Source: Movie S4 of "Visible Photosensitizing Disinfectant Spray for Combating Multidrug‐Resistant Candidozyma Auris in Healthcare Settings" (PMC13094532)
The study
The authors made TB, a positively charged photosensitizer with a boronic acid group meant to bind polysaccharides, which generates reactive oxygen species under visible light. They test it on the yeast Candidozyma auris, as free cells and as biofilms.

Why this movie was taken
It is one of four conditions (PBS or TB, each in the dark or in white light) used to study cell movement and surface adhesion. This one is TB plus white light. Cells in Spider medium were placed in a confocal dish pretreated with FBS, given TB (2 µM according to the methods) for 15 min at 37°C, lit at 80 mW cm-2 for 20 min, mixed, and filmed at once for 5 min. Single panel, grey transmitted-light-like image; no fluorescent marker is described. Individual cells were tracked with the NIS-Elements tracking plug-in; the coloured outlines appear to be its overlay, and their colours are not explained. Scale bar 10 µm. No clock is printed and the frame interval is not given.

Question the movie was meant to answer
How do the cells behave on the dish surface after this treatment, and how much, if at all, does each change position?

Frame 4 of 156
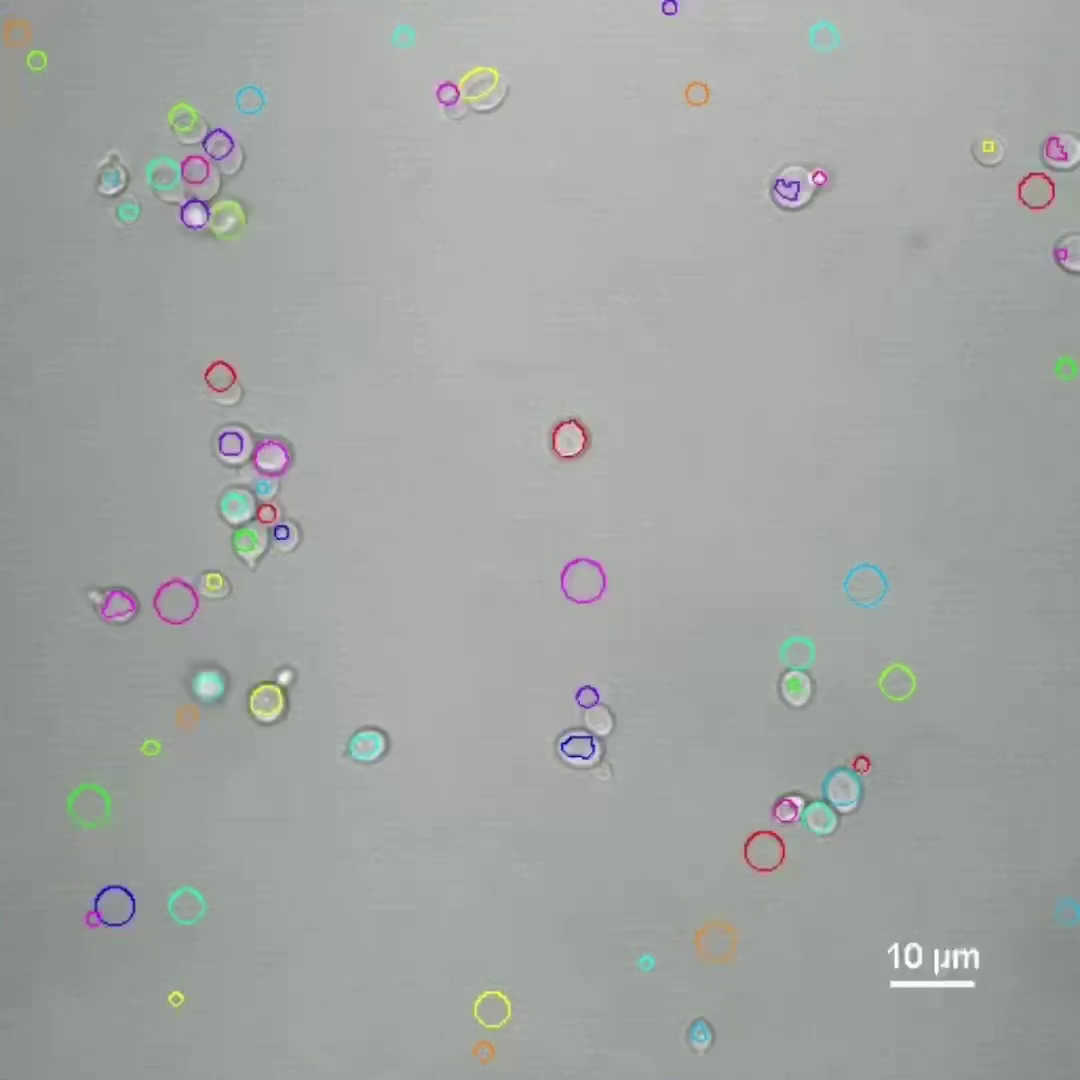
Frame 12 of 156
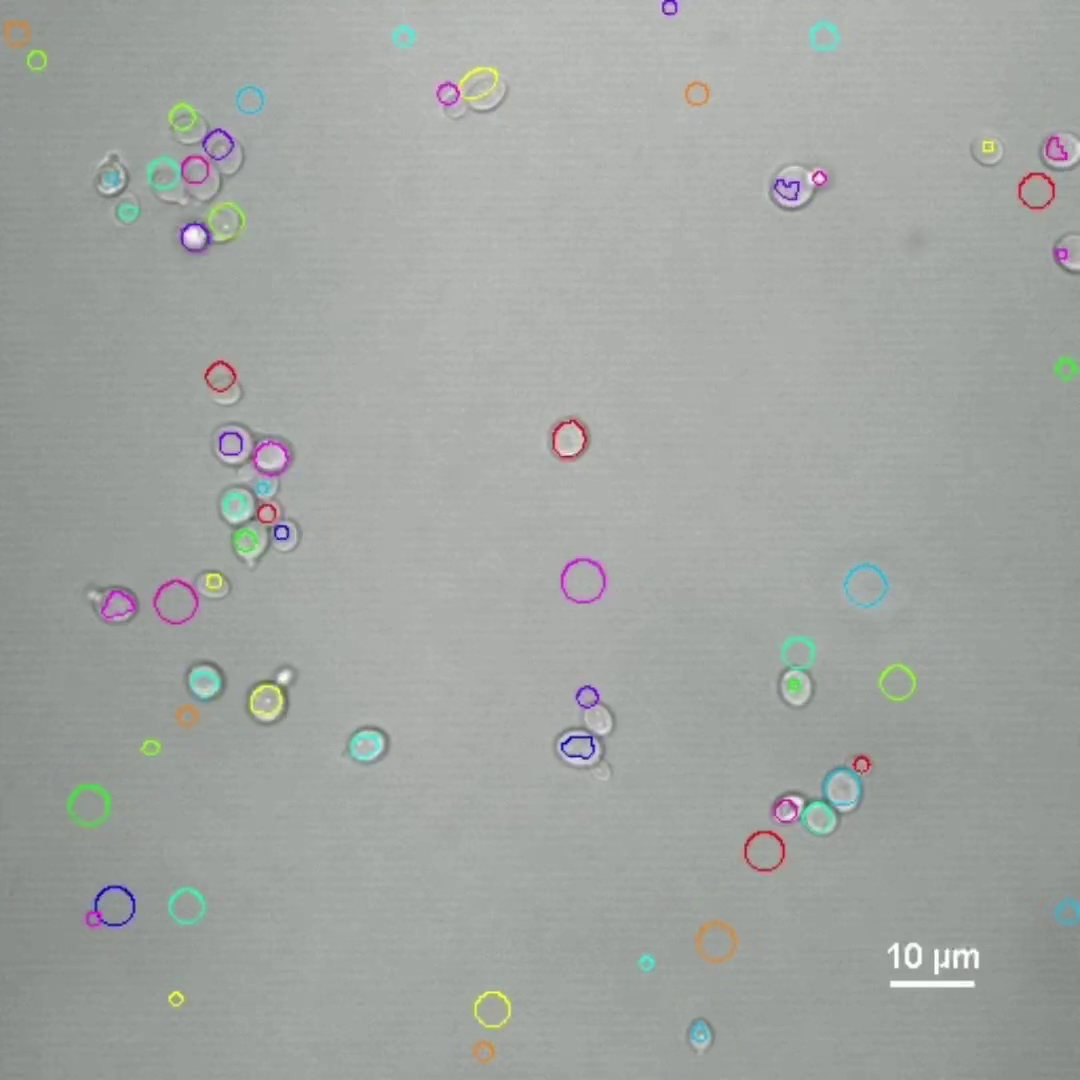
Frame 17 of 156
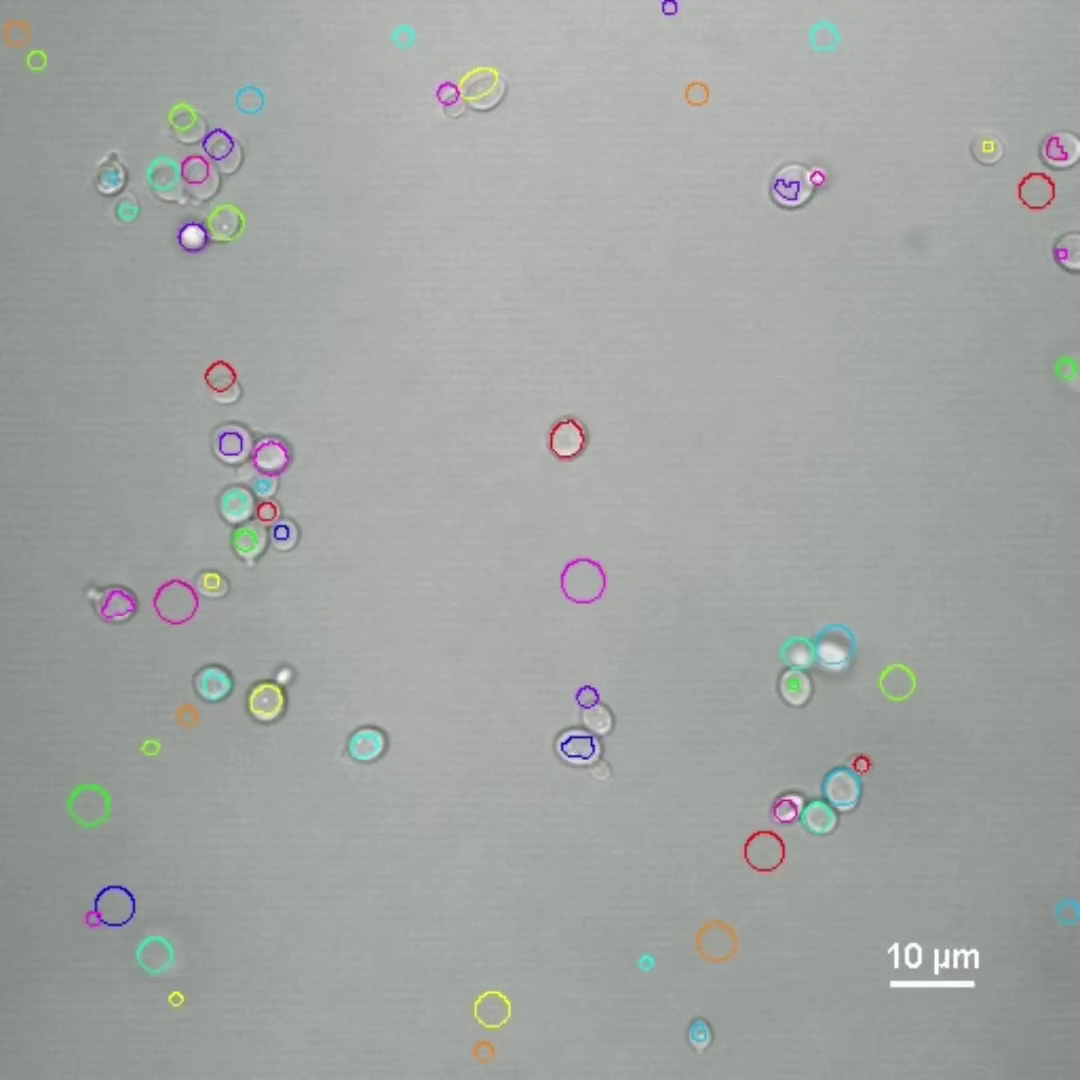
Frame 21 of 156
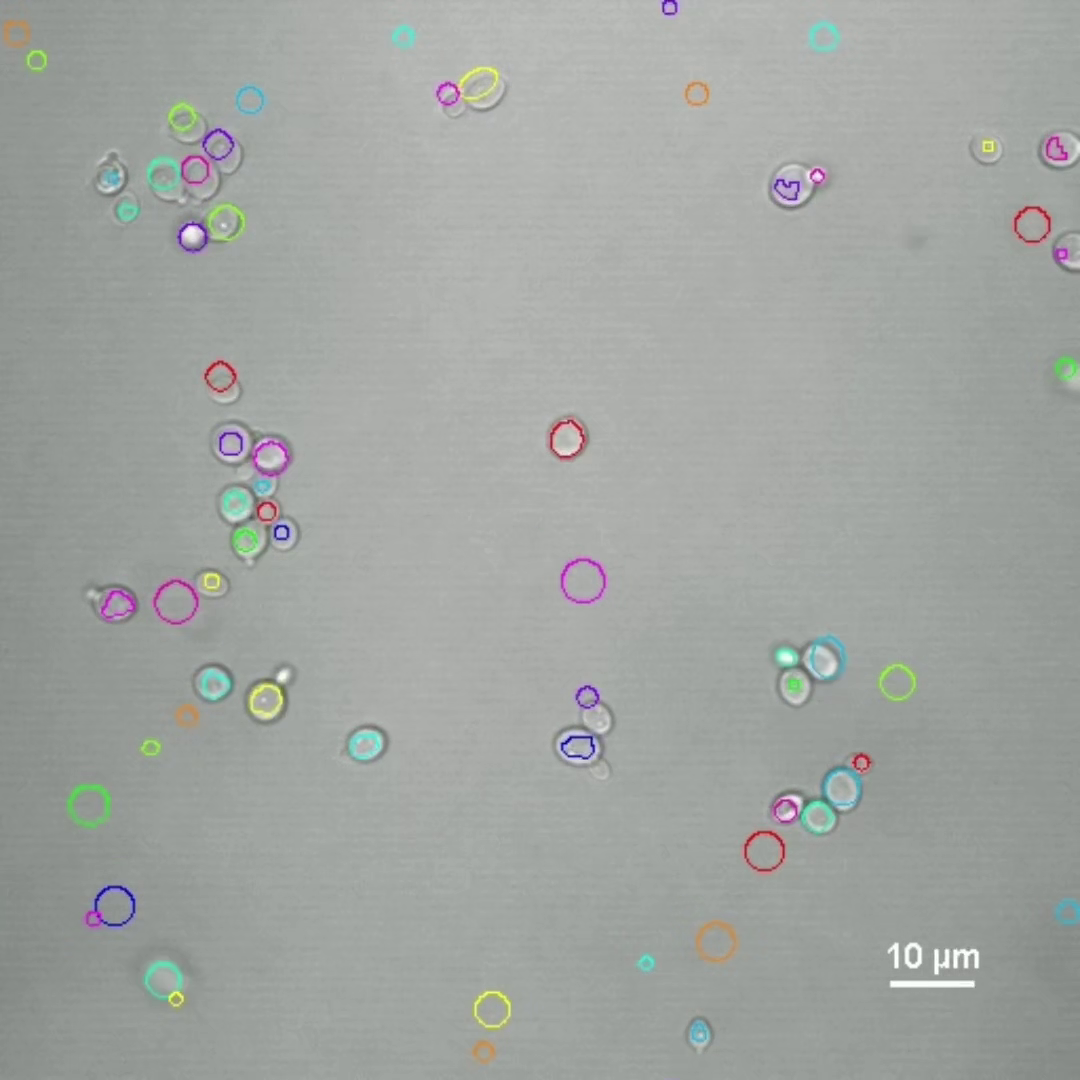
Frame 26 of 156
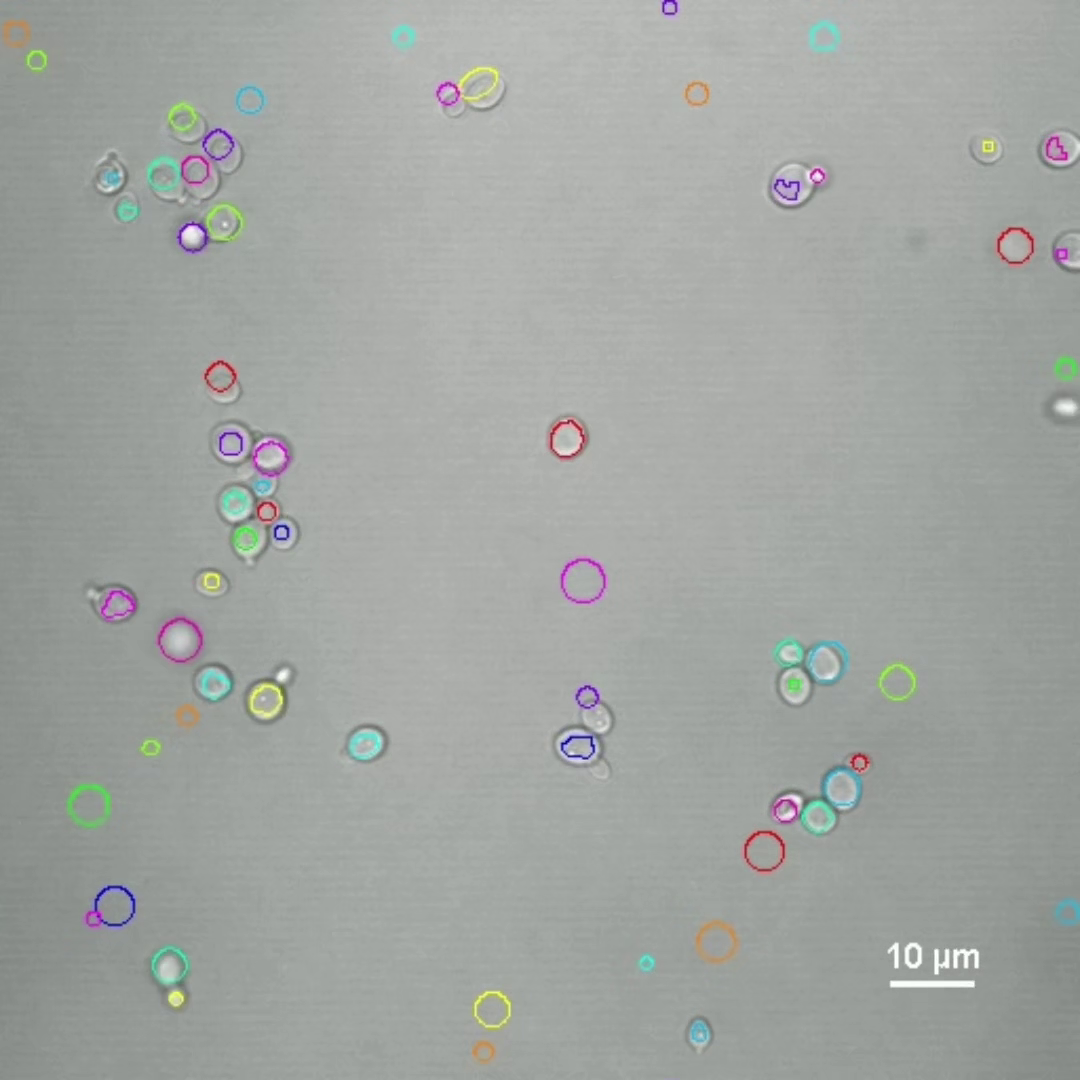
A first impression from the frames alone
After TB plus light, many yeast are still suspended and keep arriving for the whole movie, while residents are not visibly looser. Frames: cells go from haze to bright blur to sharp outline from frame 4 to frame 156, and no settled cell leaves. My earlier comparison with the companion movies found at most one or two arrivals in each. The visible difference is therefore how many cells are not yet down, not how much settled cells move. Inference: the treatment may weaken initial capture or resistance to mixing in a subset of cells while sparing those already held. A shorter delay between mixing and filming, or a different cell density, would look the same. Displacement tracking of attached cells would miss this kind of effect.

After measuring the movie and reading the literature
Yeast still settling are scored as moving
In the one dish given both drug and light, at least 15 yeast sink into view during the film while 15 of 15 clean settled cells shift only together with the whole field, so the "movement" reported for that dish probably includes late settling and image drift; why cells were still sinking is not known.

What cannot be tested comes first. There is one field per condition, no recorded delay between mixing and filming, and no count before mixing. The cause of what follows is therefore open.

In the dish given TB and light, yeast keep coming down onto the glass. A cell appears as haze, then a bright blur, then a sharp outline. The detector finds 28 objects growing to 51, with 15 new and 0 lost, and the signal rises at all 15 sites, 6 in the first half and 9 in the second. By eye there are about 20. In the three companion dishes the detector flagged 6 arrivals and 8 departures; all 14 were inspected and none was real. One true blur appears at the end of the TB-dark film. The first reader's observation is confirmed for this field.

The settled cells that could be tracked are not looser. In 15 of 15, the movement is one common shift of 1.6 um, with coherence 0.997, while a spot in the optics stays still. With that shift removed, median mean-square displacement is 0.007 um2, against 0.017, 0.007 and 0.028 in the controls.

This bears on the paper, which reports longer distances and super-diffusion after TB and light and reads them as motility and reduced adhesion. In Figure 3G, long tracks run to several of the late arrivals, whose outlines stand in empty medium beforehand. Drift by itself makes displacement grow faster than linearly: alpha is 1.65 raw and 0.49 corrected. I infer that settling and drift contribute to the published result. I cannot say they account for it: my raw displacement is 1.7 um2 against about 0.62 plotted, and other fields may have been used, as the PBS-dark panel does not look like Video S1.

Why cells were still suspended is inference. Handling is favoured at about 0.6: this movie has different brightness, much larger and slowing drift, and a sparse start. Against it, Methods describe the same immediate filming for all groups, and the arrivals do not taper, so a small delay would not suffice. Treatment-dependent lifting by mixing stands at about 0.3, but lifting was never filmed, residents never leave, and arrivals stay down.

The nearest opened paper, PMC7595616, separates adherent from flowing yeast by focus. What is left as new is a correction to the reading of this movie. Replicate dishes with timed mixing, matched density, a marker on the glass and counts above and on the surface would decide.

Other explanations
(1) TB plus light weakens early hold, so the shared mixing lifts more cells, which resettle: about 0.3. For: same nominal protocol; 0 of 2 single-factor controls shows the rain; hydrophobicity is reported to rise at 5 uM TB with light (Fig. 3F), although the movie used 2 uM. Against: no resident leaves, residents are not looser, and arrivals remain once down; the lifting itself happened before filming and is not seen.
(2) Settled cells become motile or looser (the paper's reading): about 0.05. Against: 15 of 15 clean residents share one shift, and corrected MSD is not above the controls. In this small selected sample I cannot exclude looseness in cells that could not be tracked.
(3) False arrivals from outlines or the detector: <0.03. All 15 sites show a rise in masked image signal, and strips show blur turning sharp.
(4) Altered clumping (Fig. S14, caption and text only) changing sinking: about 0.05. Most arrivals are single or budded cells.

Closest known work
Nearest opened: PMC7595616 (in part), C. albicans adhesion over time, with focus used to tell adherent cells from cells in flow. Same: separates cells coming down from cells attached. Differs: flow chamber, plasma-coated catheter material, no photosensitizer.
PMC11350713 (in part): displacement of single C. albicans under antifungals. Same: microscope displacement of treated yeast. Differs: 15 s films; displacement falls with lethal treatment; no arrivals.
PMC8446617 (in part): light with photosensitizers against C. auris biofilms at several stages, including adherence as a stage. Same: organism and type of treatment. Differs: biofilm assays; the passages read give no live view of settling.
PMC11354962 (in part): review in which drifted or directed tracks show non-linear MSD and alpha >1 marks super-diffusion. Same: the reason drift raises alpha. Differs: molecules.
PMC9697027, PMC10381569, PMC4334513: search listings only, not opened.
Left as new: only the re-reading of this movie, that its long tracks are arrivals and its residents share a drift. No new biology is established.

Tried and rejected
Full-resolution tracking returned nothing and was replaced by half resolution.
Detector events in controls: 14 of 14 (6 arrivals, 8 departures) rejected on inspection.
Expected tapering of arrivals if the dish were close to settled: tested and not found (6 then 9); this lowered the handling explanation from 0.7 to 0.6.
Claim that drift and settling fully explain the published alpha: dropped, since MSD size differs nearly threefold.
Flow dragging attached cells: less likely than stage drift because the shift is nearly uniform (change <=0.18 um across the field) and slows; not excluded by a fixed marker on the glass.
Selection caveat: clean residents were those with residual <0.6 um. In main this removed no true resident among those tracked, in controls it removed 3, 1 and 2 tracks; with all tracks kept, corrected medians at the same lag are 0.013 (main), 0.018, 0.007, 0.031, still not above the controls. But with all tracks kept the mean in main is higher than any control, 0.33 against 0.04-0.24, because of the arriving cells, text and spot.

